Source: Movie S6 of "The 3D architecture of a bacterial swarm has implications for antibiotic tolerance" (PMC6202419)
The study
The authors track single fluorescent cells inside the dense, multilayered part of a Serratia marcescens swarm on agar (about 40 µm high, about 100–400 µm behind the advancing edge), and test how surfactant, chemotaxis and antibiotics affect where cells are and how they move.

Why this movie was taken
It is the antibiotic condition. Wild-type cells swarm on agar containing kanamycin, an inhibitor of protein synthesis (concentration not stated for this movie). GFP-expressing cells are mixed about 1:1000 with unlabelled cells, which fill the field but are not seen. Single greyscale epifluorescence panel, viewed from above, with the focus set at the agar surface. A cell at the agar appears sharp and small; a cell higher up appears as a defocused diffraction ring, and the larger the ring, the higher the cell. Acquisition was at 33.33 frames/s; the legends refer back to a companion movie described as real-time, with a 100 × 100 µm field. No clock or scale bar is visible in the frames supplied.

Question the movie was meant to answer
With kanamycin in the agar, at what heights are the labelled cells found, and how do they move over time?

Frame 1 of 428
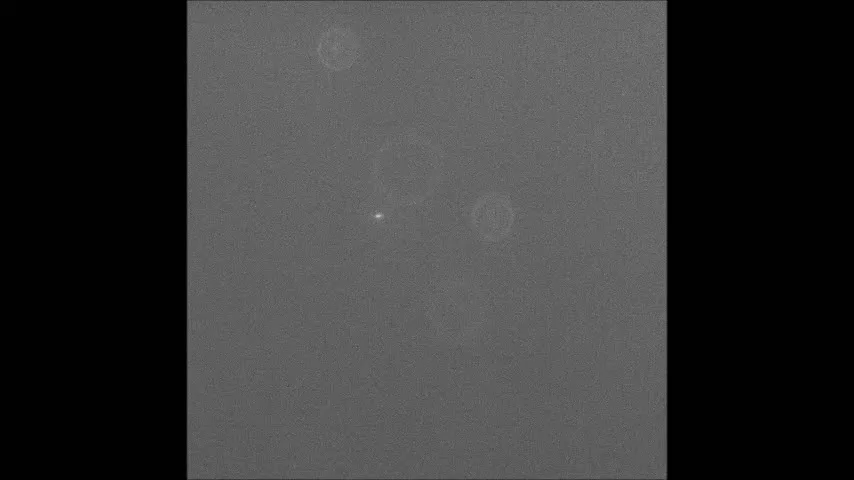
A Serratia marcescens swarm is a dense, wet, multilayered population in which flagellated rods swim past and push one another in a thin fluid film, drawing water and nutrients from the agar below; in this species a secreted surfactant helps the film spread (PMC3353980). Here the agar also supplies kanamycin, which binds the 30S ribosomal subunit and disrupts translation. Flagella already built run on the proton motive force, so cells could keep swimming for some time after exposure. The experiment asks whether the drug shifts cells away from its source, toward the top of the swarm, or changes how they move vertically. Other work shows that swarms tolerate kanamycin better than planktonic cells even while a susceptible subpopulation dies, and recounts live swarm cells moving away from an antibiotic source (PMC7438516).

At this moment one GFP cell lies at or very near the agar, imaged as a compact bright spot, and every other labelled cell sits well above it. Two share similar intermediate heights, giving rings of nearly equal size, and a fourth is higher, with a wider, fainter ring. A still fainter ring, slightly narrower than the fourth's, is probably a fifth cell a little below it. The unlabelled majority fills the apparently empty space. So kanamycin has not completely cleared the agar surface, but one frame cannot show motility, survival or a height preference.

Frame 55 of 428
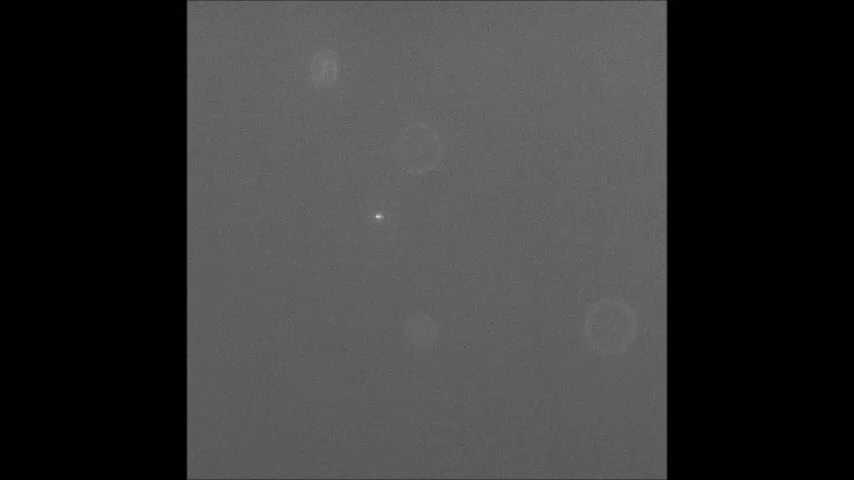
Kanamycin has not stopped this part of the swarm: four of the five readily visible labelled cells changed height and position within about 1.6 s. Three sank, including the faint ring from the first note, now confirmed as a cell. One of these levelled off after about 0.4 s and then held nearly the same height while reversing its lateral course; the faint cell also turned back and sank to a similar level. The fourth mover swept past its neighbours, covering over 30 µm if the field is 100 µm wide, and rose slightly overall with fluctuations before its lateral motion nearly stopped.

The descents stopped short of the agar: the lowest movers still gave discs about 6 µm across, never the compact image of the agar-level cell. In the drug-free companion movie many moving cells do contract to such spots, so a zone just above the drug source may be going unused here. The agar-level cell stayed sharp and in place, so neither focus drift nor bulk sliding explains the others' paths. It may be adhered or immotile, but damage by the drug cannot be inferred. Existing flagella probably still turn in the others, while jostling and swirling flow from unlabelled neighbours probably carry cells too. The descents argue against uniform upward escape, though five cells cannot establish a height preference.

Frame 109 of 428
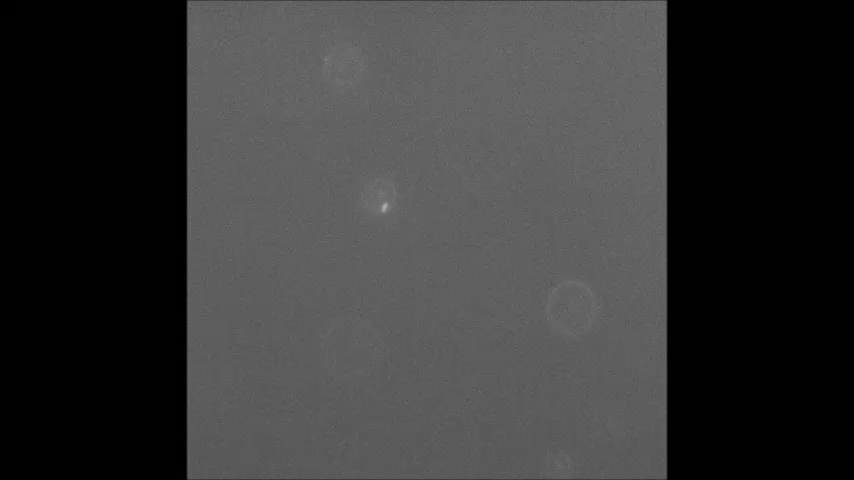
Cells at the lowest occupied height are exchanging with cells higher in the swarm, so their earlier descent was not one-way settling. The faint cell that had sunk swims or is carried sideways, turns back, then climbs steadily: its ring widens and fades while it covers over 20 µm in about 1.1 s, if the field is 100 µm wide. The cell at one side rises, then returns to about its starting height. The middle cell rises slightly, then descends, while the lowest of the movers keeps its level for most of the interval and rises only in the last 0.2 s. A sixth labelled cell enters at the margin and sinks overall, but like the others it stops before its disc becomes a compact spot.

The agar-level cell now weakens the permanent adhesion or immotility reading: after staying in place for about the first half of the interval, it turns and shifts roughly 2 µm. Its image also lengthens from a compact, bright spot into a dimmer short rod, as if a cell standing partly on end were tipping over to lie flatter on the agar. The ring overlapping it belongs to a higher cell, so unlabelled neighbours, local flow or its own flagella probably moved it. These mixed directions support vertical mixing above the agar under kanamycin rather than a shared escape response.

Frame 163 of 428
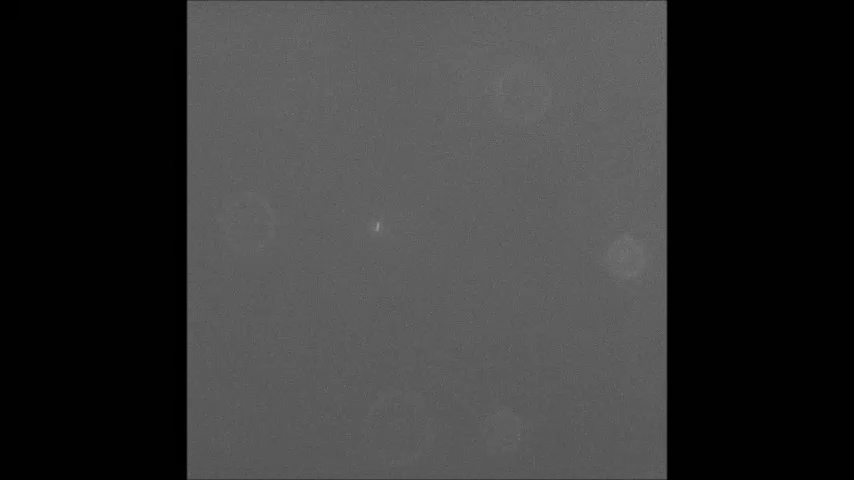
Cells continue to move between layers, and some now reverse vertical direction within a second, so neither their rise nor their descent amounts to commitment to a level. The lowest mover of the previous interval shoots up in about 0.3 s, creeps higher until about 1 s, then sinks part of the way back, travelling nearly 40 µm laterally over the interval (about 23 µm/s in a 100 µm field). The cell that had overlapped the agar-level cell rises, sinks, then climbs sharply in the last 0.3 s. A third turns back laterally and descends, while the sixth rises a little; the faint cell near it dips, then climbs to one of the highest levels seen.

The agar-level cell drifts about 4 µm and turns until its long axis lies roughly 65° from where it began, now showing a rod outline about twice as long as at the start. It keeps moving after its labelled neighbour leaves, so permanent adhesion is unlikely, but weak motility or crowding near the agar remains possible. Swimming and collective flow probably combine to stir the upper part of the kanamycin-treated swarm, giving individuals changing rather than fixed distances from the drug source, although none of the moving cells comes down to it.

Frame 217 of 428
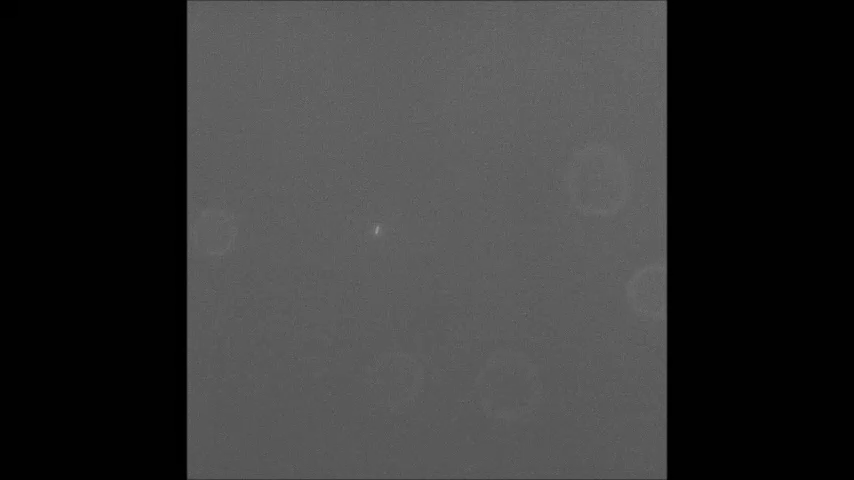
Nearby cells now sometimes move in step, suggesting that shared flow as well as individual swimming carries them through the depth of the swarm. Two neighbours, 25–30 µm apart by then, dip slightly over the first 0.6 s, then climb together within about the next 0.6 s, their rings widening. Meanwhile, across the field, another cell rises slightly, turns and sinks, travelling about 15 µm out and a similar distance back. The sixth cell climbs steeply within the first 0.3 s and stays high; it and the high cell beside it drift roughly 10 µm the same way, then both descend near the end. Swirls driven by unlabelled cells could link such pairs, though chance agreement is possible.

The agar-level cell shifts less than 1 µm and stays sharp, so crowding, drag near the agar or weak motility probably holds it there. No other labelled cell reaches the agar, but six cells cannot show that kanamycin excludes them.

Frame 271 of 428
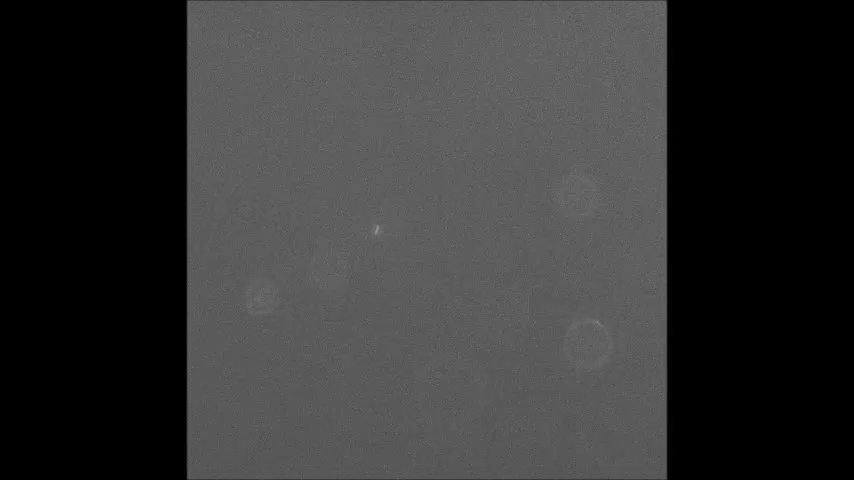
Shared vertical motion proves brief, as expected if short-lived swirls carry cells together and then release them. The two neighbours whose descent began earlier keep sinking together for about 0.5 s, then split: one continues down until about 1.3 s and climbs again at the end, while the other shifts roughly 10 µm sideways within 0.3 s, its ring widening, then sinks gradually. Another cell sinks, rises and sinks again within the interval, while the sixth cell, very faint, remains high.

The cell near the opposite margin travels about 20 µm inward, descends modestly, then turns back. Three cells therefore finish clearly lower than they began, which weighs against a steady upward escape from kanamycin in the agar. Yet all three bottom out at about the same height, their discs still about 6–8 µm across, so the lower limit to their range looks shared rather than accidental to one cell. What sets it, avoidance, crowding below or weak downward flow there, cannot be read from the movie.

The agar-level cell barely moves, even as others pass within about 15 µm at higher levels. Slower flow or crowding at the agar probably shields it; transient attachment or weak motility also remains possible.

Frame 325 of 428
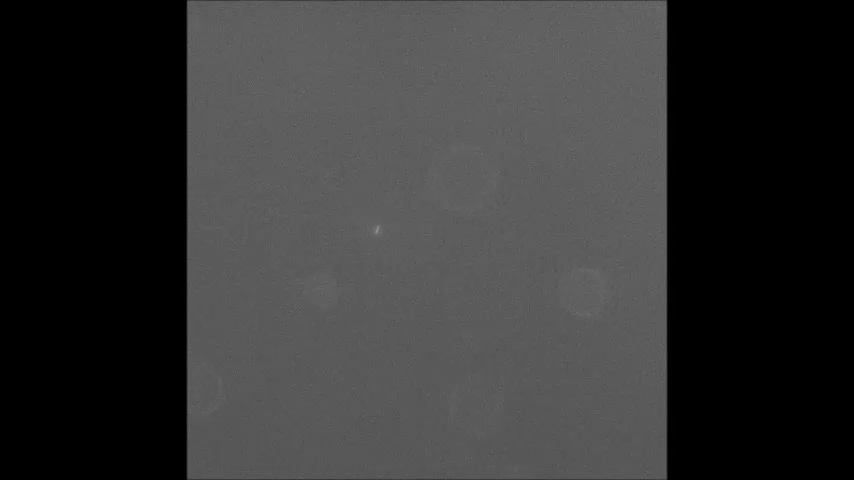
The swarm is still exchanging cells between layers under kanamycin, and the earlier descent has given way to climbing. Both cells of the formerly paired group rise steeply within about 0.3 s, yet they soon part: one crosses roughly 24 µm, dipping for a moment at about 0.9 s before regaining its height, whereas the other stays high until about 1.2 s, then drops back near its starting height in the last 0.4 s. Across the field, a third cell climbs more gradually for about 1 s while moving toward the margin.

That cell's neighbour, initially about 15 µm away, sinks over the first 0.7 s and then lingers at the lowest level the moving cells occupy, still clearly above the agar. Opposite motion this close fits small-scale stirring, since cells rising in a crowded film must be replaced by others or by fluid, though independent swimming could also produce it. The sixth cell, high and faint until now, also joins the exchange: it drops steeply over the first 0.7 s, rebounds most of the way within another 0.5 s, then eases down again, so even the upper layers are not a stable refuge.

The agar-level cell has now held its place and orientation for about 3 s, making transient attachment somewhat more plausible, though shielding or weak motility could still explain it.

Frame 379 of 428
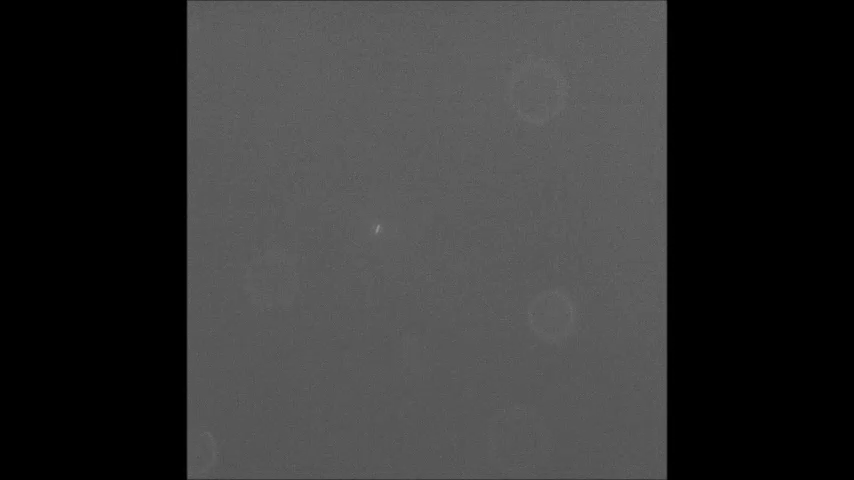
The swarm keeps turning over under kanamycin, and positions have partly swapped: the cell that had stayed high now sinks, its ring narrowing over about 1 s before widening again, as it travels roughly 24 µm if the field is 100 µm wide. The low cell near the agar-level cell lingers for about 0.8 s, then climbs until its ring is almost as wide, so neither height is a lasting refuge or trap. The other member of the former pair dips, rises, then drops back near its starting height in the last 0.3–0.4 s. A dim labelled cell also becomes visible, sinks at about 1.2 s to roughly the lowest level any mover has reached, and rises again. Such fast, unsynchronised exchange suits local stirring combined with swimming, and would probably average exposure across the heights these cells visit, if drug levels vary there; it does not carry them down to the agar.

The cell at one margin leaves view; a ring there later may be its return or a newcomer.

The agar-level cell has now stayed put for nearly 5 s while its neighbour climbed away, further favouring transient attachment or slow near-wall flow.

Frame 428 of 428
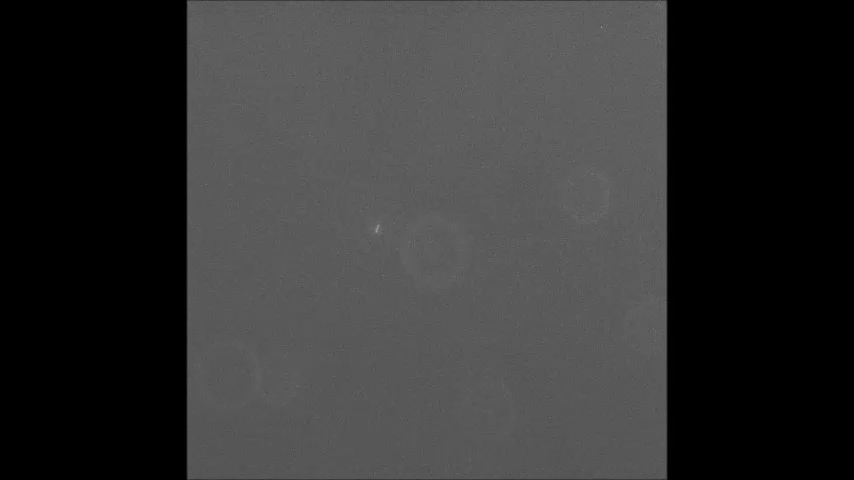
Under kanamycin the swarm ends the movie with its moving cells still trading heights, but only above the lowest layers. The two cells on one side sink over the first 0.3–0.5 s, hold low positions within the movers' range, then diverge: one climbs abruptly over about 0.3 s while darting roughly 9 µm sideways (over 35 µm/s in a 100 µm field), whereas the other stays lower, travels over 20 µm and rises only slightly at the end. Such a burst after a pause probably reflects capture by a passing upward jet, though its own flagella could contribute.

Across the field, one cell holds its height for over half a second, then drops within about 0.3 s just as another, climbing gradually, closes to within 10 µm, again fitting small-scale overturning. A newcomer enters at the opposite margin.

The agar-level cell has now kept its place and orientation for more than 6 s, favouring transient attachment, though loss of motility is also possible. Over about 13 s, the others show frequent vertical reversals with no steady drift up or down, yet not one contracts to the compact image of a cell at the agar. In the drug-free companion movie several labelled cells are in focus at the agar in every frame, most of them moving, so kanamycin probably raises the floor of the motile population; more fields would be needed to be sure.

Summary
A swarm is a crowded, wet film in which flagellated rods swim and push one another, producing flows that carry cells in three dimensions. Kanamycin in the agar inhibits protein synthesis, but already built flagella need no new protein to turn. Over about 13 s, the moving labelled cells mixed through the middle and upper film but never came down to the agar, where one cell lay almost still. By 1.6 s, three had sunk, levelling off above the agar or still descending; by 3.2 s, one of these had climbed again. From about 3 to 10 s, cells reversed vertical direction repeatedly, often within a second, while travelling tens of micrometres sideways (assuming a 100 µm field). Some neighbours rose or sank together briefly, then separated; others moved oppositely. Exchange continued to 12.8 s. The agar-level cell turned and moved between about 2.5 and 6 s, then held its place. Swimming and neighbour-driven flow probably both contributed; the movie cannot separate them.

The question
The movie answers much of it. Movement is clear: cells rise, sink and reverse within about a second, with no sustained escape or settling. Frames 1, 109, 217, 325 and 428 show changing ring sizes and positions. Height is answered relatively: movers range between rings about 6 and 15 µm across, and none contracts further, while one cell stays sharp at the agar throughout. In the drug-free companion movie, 2 to 10 labelled cells are in sharp focus in each frame sampled, and most of these move. The authors' legend likewise infers that the lowest levels lack moving cells, and reads the agar-level cell as a rare survivor. So kanamycin probably leaves the lowest layers without motile cells. Limits remain: this is one field, chosen to show the agar-level cell, with few cells; ring size is uncalibrated here, and the highest cells may be too faint to detect.

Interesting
1. The agar-level cell first looks like a compact bright spot, then turns and lengthens into a dimmer rod from about 2.5 s, drifts, and parks from about 6 s while others pass above. It probably tipped from partly upright to lying flat. Parking is clear; attachment is a moderate guess, with drug-weakened motility or slow near-wall flow as alternatives. Labelling flagella, adding a viability stain and comparing adhesion mutants and drug-free swarms would test this.

2. Neighbours roughly 25–30 µm apart climb together around 6 s and again just after 8 s, then separate, while cells 10–20 µm apart move oppositely around 8.5 and 12 s. This could reflect short-lived vertical swirls, but confidence is low to moderate because pairs are few. Mapping velocity correlations in 3D, with passive beads or non-motile cells included, would test it.

3. Several cells descend independently and stop at nearly the same height, with discs about 6 µm across. A shared floor is well supported here; its cause is not. Cells may avoid a signal from dying cells near the drug, as suggested for swarms and supported by a later account of live cells leaving the antibiotic source (PMC7438516), or a slow layer of dead or immotile unlabelled cells may block them, although that account says dead cells were not always at the bottom. Staining dead cells, and tracking in 3D at several kanamycin doses, would separate these.

